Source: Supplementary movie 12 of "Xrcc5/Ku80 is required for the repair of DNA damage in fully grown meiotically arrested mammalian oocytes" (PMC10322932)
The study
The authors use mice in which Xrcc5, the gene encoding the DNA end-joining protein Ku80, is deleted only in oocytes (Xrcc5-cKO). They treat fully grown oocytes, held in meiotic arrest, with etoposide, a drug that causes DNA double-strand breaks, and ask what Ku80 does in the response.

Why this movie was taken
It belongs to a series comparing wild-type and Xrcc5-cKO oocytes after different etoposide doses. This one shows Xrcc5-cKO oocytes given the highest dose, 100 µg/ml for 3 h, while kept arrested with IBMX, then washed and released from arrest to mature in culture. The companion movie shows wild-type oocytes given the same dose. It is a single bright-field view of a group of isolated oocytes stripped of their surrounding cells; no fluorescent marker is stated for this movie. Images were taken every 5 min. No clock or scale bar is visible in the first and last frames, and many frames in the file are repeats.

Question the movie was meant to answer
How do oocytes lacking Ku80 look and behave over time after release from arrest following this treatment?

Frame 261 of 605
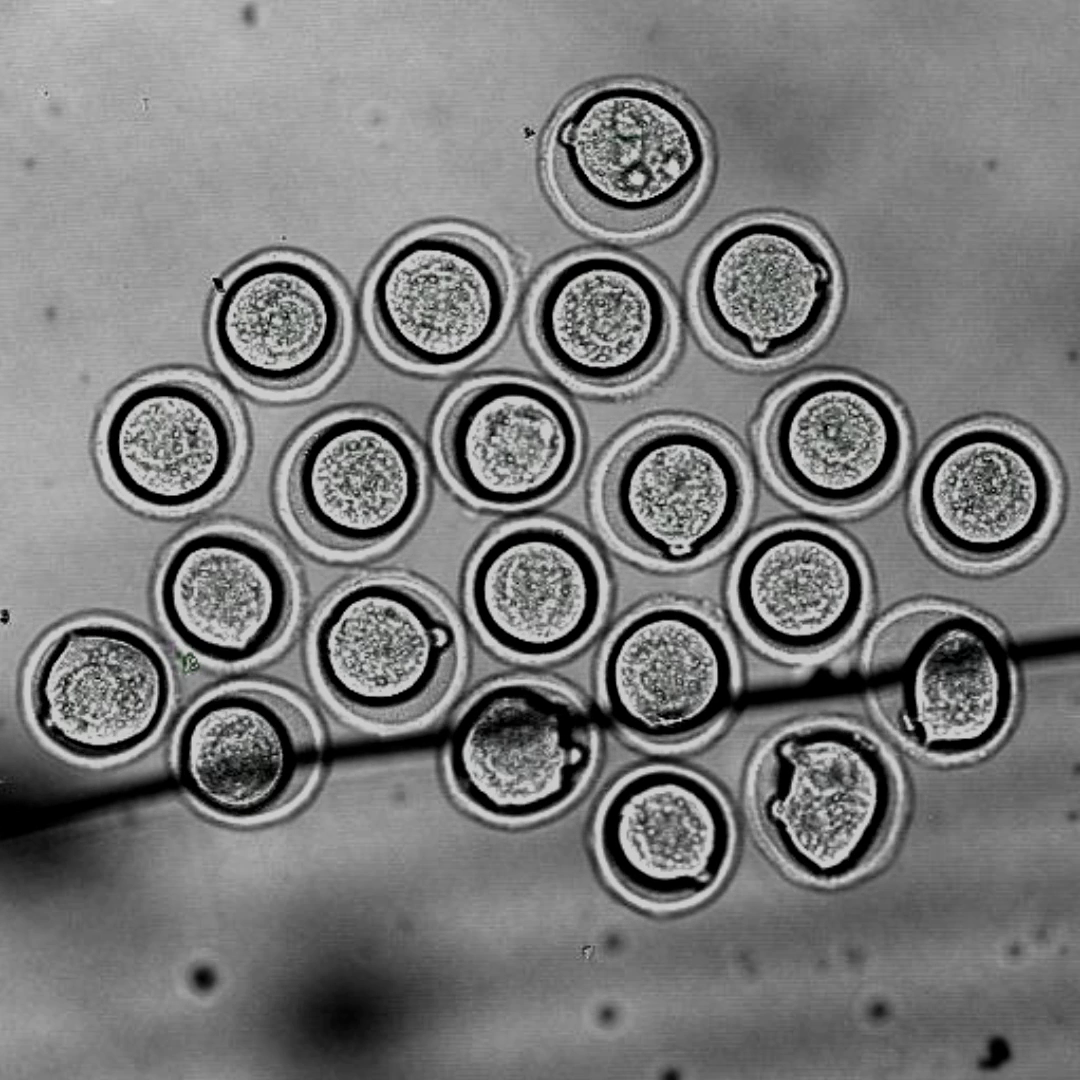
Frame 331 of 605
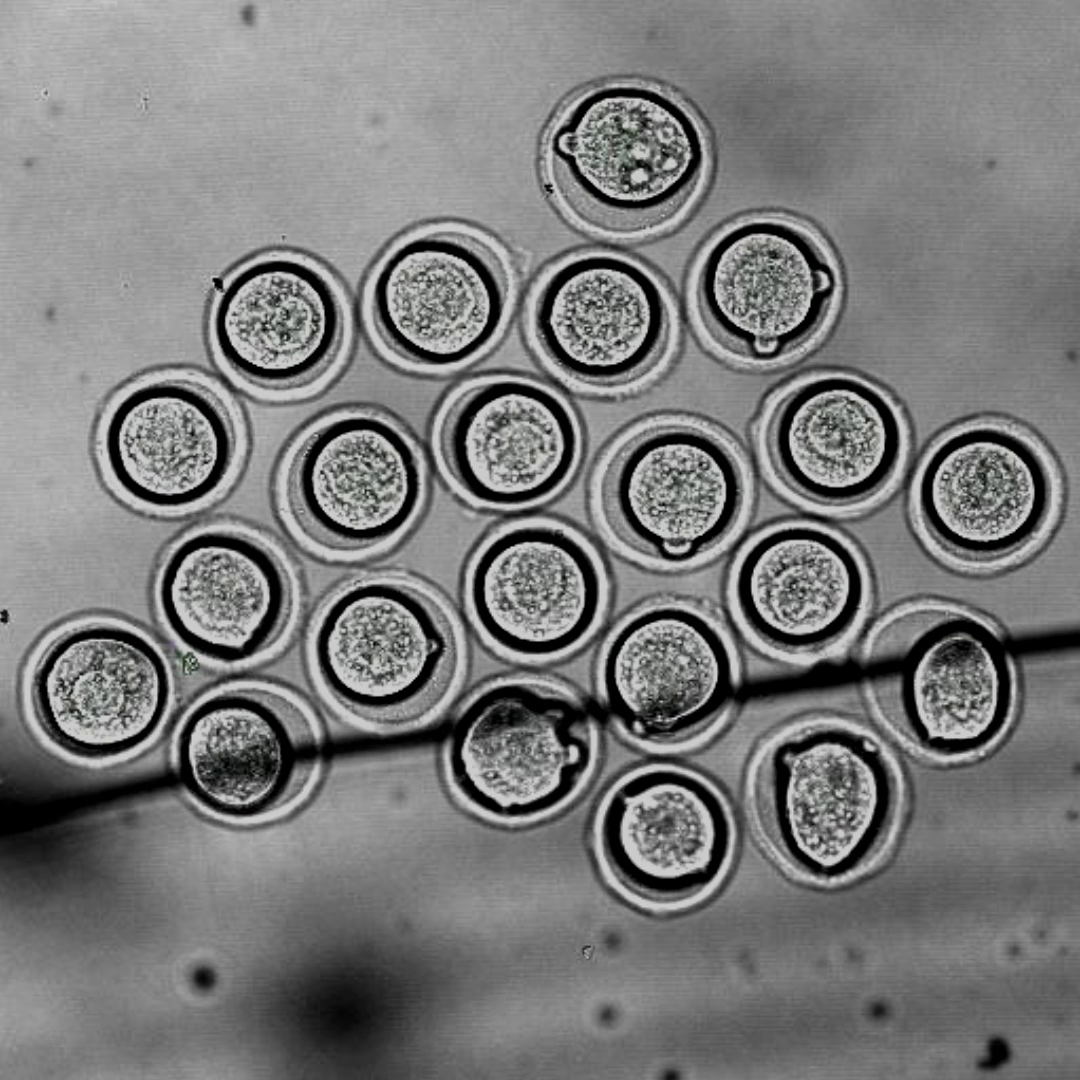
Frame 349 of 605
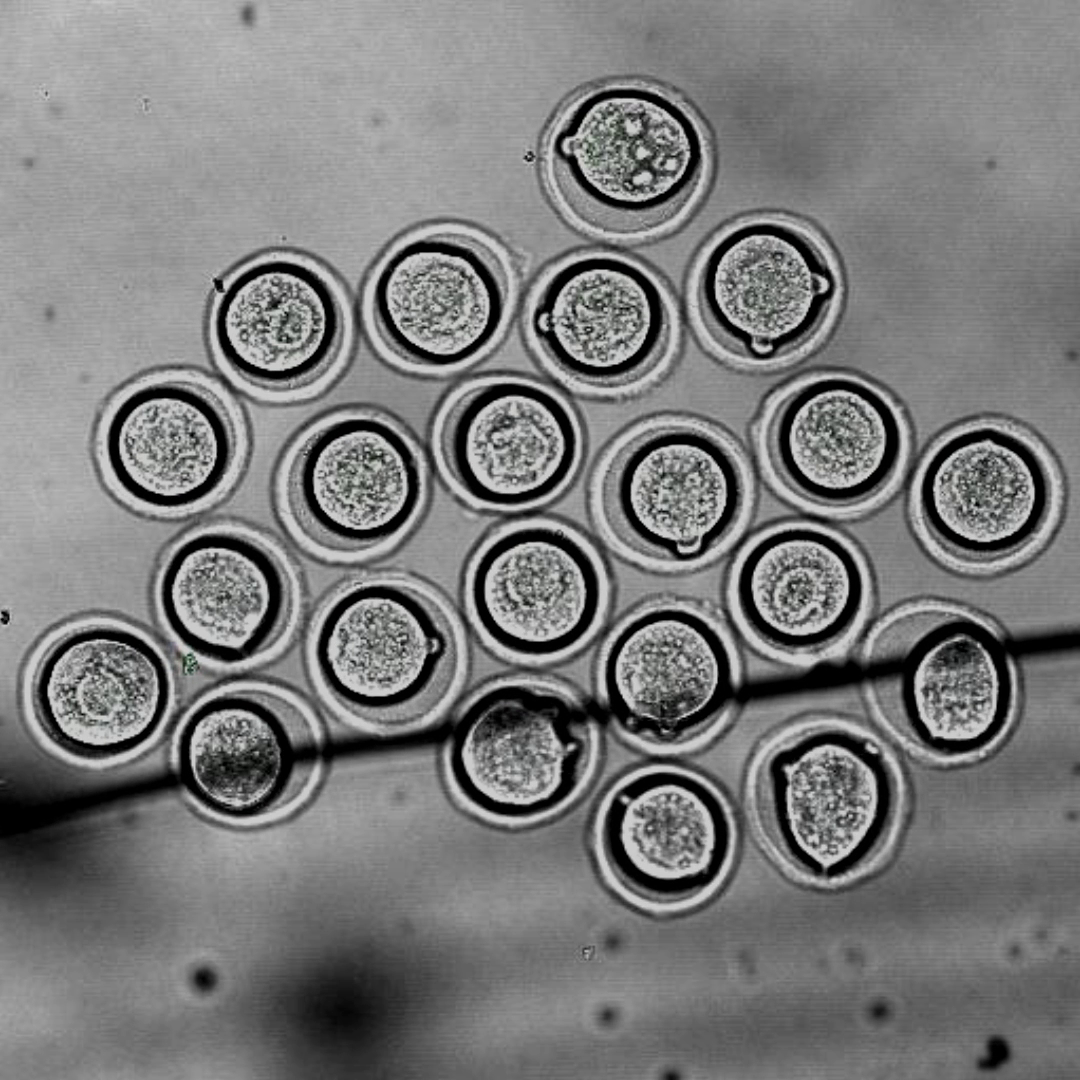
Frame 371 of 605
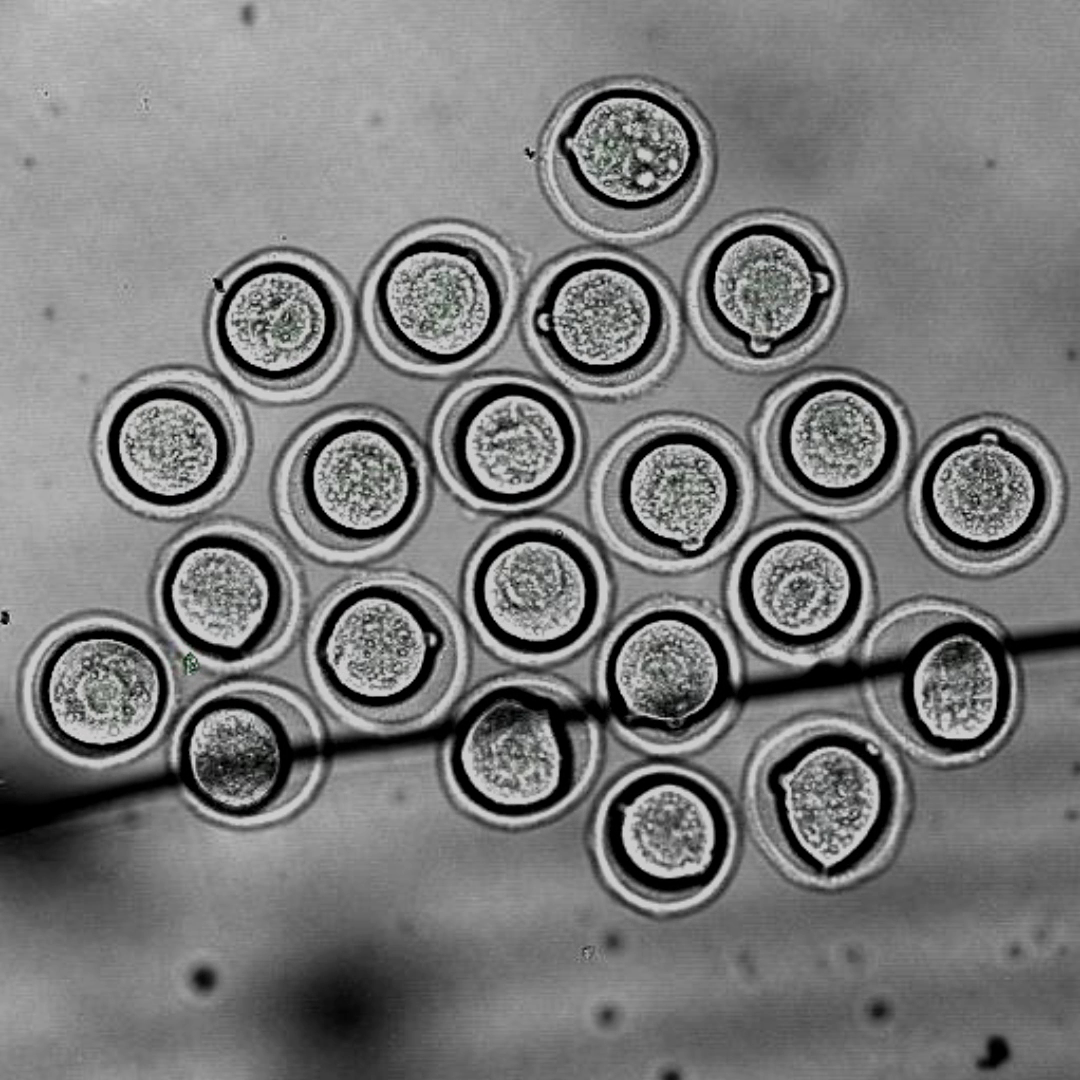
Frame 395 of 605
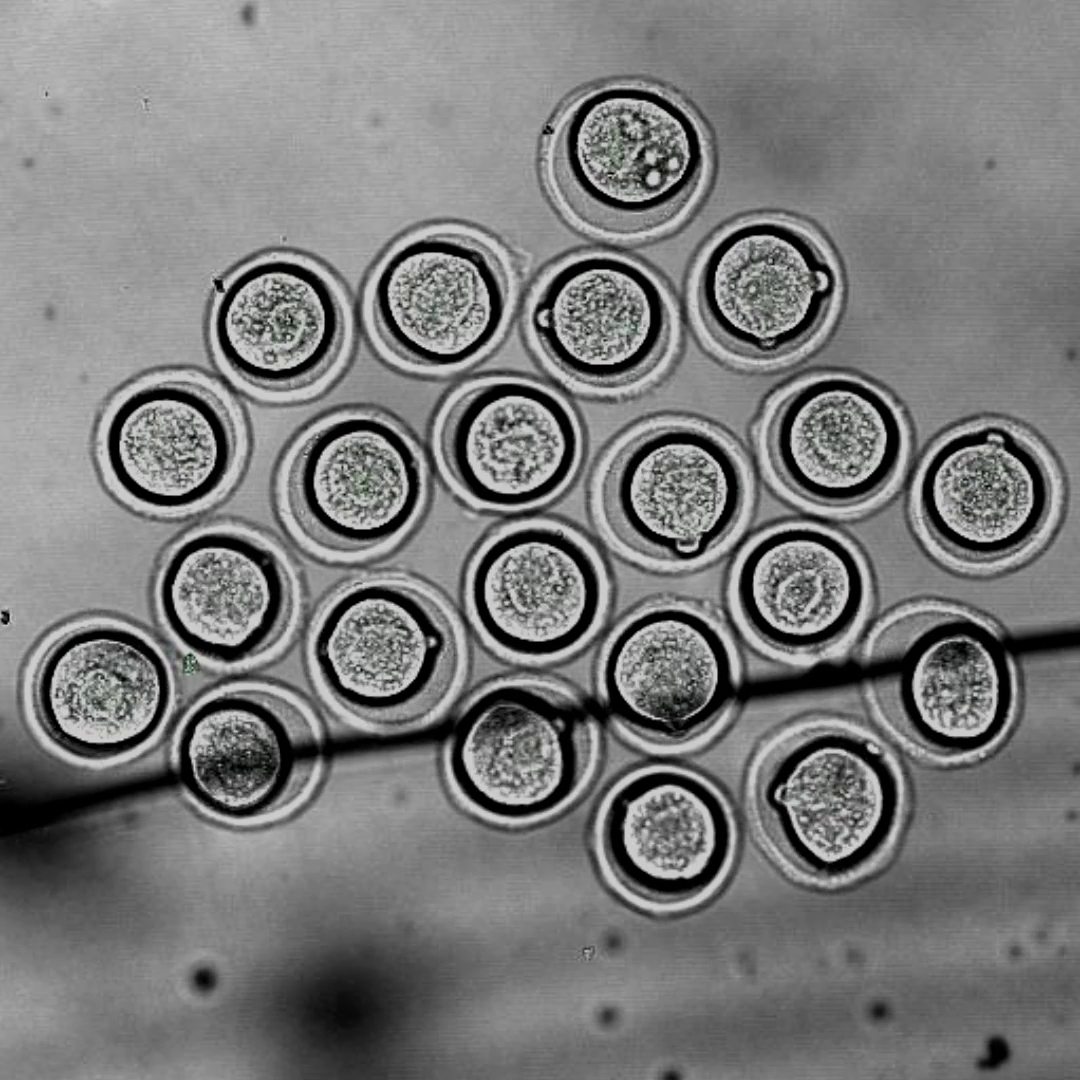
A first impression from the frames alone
A transient wave of small cortical buds in meiosis I, well after nuclear breakdown, that mostly subsides. Seen: oocytes that were round after nuclear breakdown put out small buds in close succession from about frames 208-261. Many of these shrink between about frames 331 and 415 without lysis. Several budding cells never touched the medium's edge. Known: mouse oocyte cortex normally softens during meiosis I as actin thickens and myosin-II leaves the cortex. Inference: damaged or Ku80-deficient oocytes may overshoot this programmed softening, so buds would mark a cell-cycle-timed mechanical window rather than dying cells. The wild-type companion showed no comparable wave in the frames viewed, but the retreating medium edge is a confound.

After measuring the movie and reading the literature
Damaged Ku80-less eggs bud; paper reports it
In this one movie 7 of 16 heavily damaged mouse eggs lacking the DNA-repair protein Ku80 (counting those away from the moving edge) pushed out small surface buds, against 0 of 16 normal eggs at the same dose; 4 of the 7 later lost them, and the paper already reports this as "oocyte fragmentation".

What could not be tested comes first. This bright-field movie carries no DNA, actin or tension readout, so no mechanism can be decided, and there is no second movie of Ku80-deficient oocytes at this dose.

The buds themselves are real. After removing repeats, the movie holds 59 distinct images. Among 16 Ku80-deficient oocytes that the moving edge never reached, seven grew discrete buds with a bright lumen and dark cap; none of 16 wild-type oocytes at the same dose did. Each genotype is one dish, so the cells are not independent replicates.

The description as a close wave that mostly subsides by frame 415 is too neat. Three of seven interior onsets fall in frames 208-261, one earlier, three after 331. Most cells are budding near frames 373-383. Two of seven buds fade by about frame 425, two more by about 550, one leaves a remnant and two persist. None of the seven cells lyses.

The edge cannot be the only cause. It is essentially still before interior buds begin, although one small late step falls within the onset range. Shrinkage is equal in both genotypes, and Fig. 4C shows similar buds in a field with no visible edge. It does confound the edge cells: two score positive just as the line reaches them.

Is this a cell-cycle window? Onset correlates with nuclear breakdown (rho 0.75, p=0.05, seven cells), which favours the first reader. But delays span 12 to 36 images, and all 16 interior cells broke down early, so that alone does not mark the budding ones. Wild-type cells are often more angular without budding, and published softened oocytes show stable overall deformation. I lean weakly to protrusions raised by scattered chromatin, since the paper finds clumped, scattered chromosomes here and sperm chromatin raises cones that regress. Against this, scattering occurs with or without fragments, Fig. 4D shows no obvious actin caps, and one untreated Ku80-deficient oocyte also blebbed and recovered.

The paper reports the finding: "oocyte fragmentation" from 4 h in Ku80-deficient oocytes only, plotted to 6 h, most fragments broken down later. What remains is small: in this movie, buds that shrink in place, late starters and persisters. Matching Figs 3B and 4A implies about 15 min per image rather than the stated 5 (inference).

The deciding test is live DNA and actin imaging: buds without chromatin beneath them would reject my account.

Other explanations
1. Overshoot of programmed cortical softening (first reader; about 25%). For: 7 of 7 interior budding cells bud after nuclear breakdown and onset correlates with it (rho 0.75, p=0.05, n=7; delay SD 8.0 slightly below 9.3 for absolute onset). But all 16 interior cells broke down early, so "after breakdown" does not discriminate. Against: delays range 12-36 images; cVCA-softened oocytes show stable whole-shape deformation in passages read; WT at this dose is often more angular than interior cKO yet does not bud. Cortical tension was not measured.
2. Sublethal membrane damage or apoptosis-like blebbing (about 20%). For: vacuoles in the uppermost cell; blebbing and recovery in one untreated cKO cell. Against: none of the 7 lyses. No death marker exists here.
3. Moving edge, drying or osmotic change (about 10% for interior cells; likely important at the edge). For: two edge cells score positive from index 5, as the line reaches them; the WT companion has no such edge, so genotype and edge are confounded in this pair; a last edge step near index 27 falls within the onset range. Against: interior buds mostly begin when the edge is still, equal shrinkage in WT, buds in Fig. 4C without a visible edge.

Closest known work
Nearest: PMC10322932 (source, opened): reports and plots the buds, their genotype and dose dependence, and later breakdown. Left over from this one movie: 4 of 7 shrink away in place, 1 to a remnant, 2 persist; 3 of 7 start after frame 331.
Others, passages read: PMC2746308, sperm-chromatin cones that never abscise and regress, in fertilised MII eggs. PMC3135614, blebs in 13% and protrusions in 13% of maturing mouse oocytes in simulated microgravity with disrupted spindles, scored at 16 h, no regression described. PMC7125192, softened oocytes with stable deformations, no discrete buds in passages read. PMC4659839, etoposide MI arrest with DNA fragments and normal spindles, budding not mentioned in passages read. PMC11754672, chromosome fragments after repair inhibition, cell budding not found in passages read.
Abstract only: PMC3179692, chromosome-induced cap protrusion in MII eggs.

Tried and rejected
First detector (contour residual) missed buds because the traced edge crossed their necks, and scored angular WT cells higher than budding cKO cells; replaced by a rim-brightness score. Osmotic shrinkage as the genotype difference: rejected, equal in WT. Edge as sole cause: rejected for interior cells, not for edge cells. A tight window locked to nuclear breakdown: not shown; the correlation (rho 0.75, n=7) leaves a looser link open. My own earlier count of four interior onsets near frames 208-261 was wrong: it is three, plus one earlier. Searches for transient oocyte blebbing and scattered-chromosome caps gave no direct precedent.

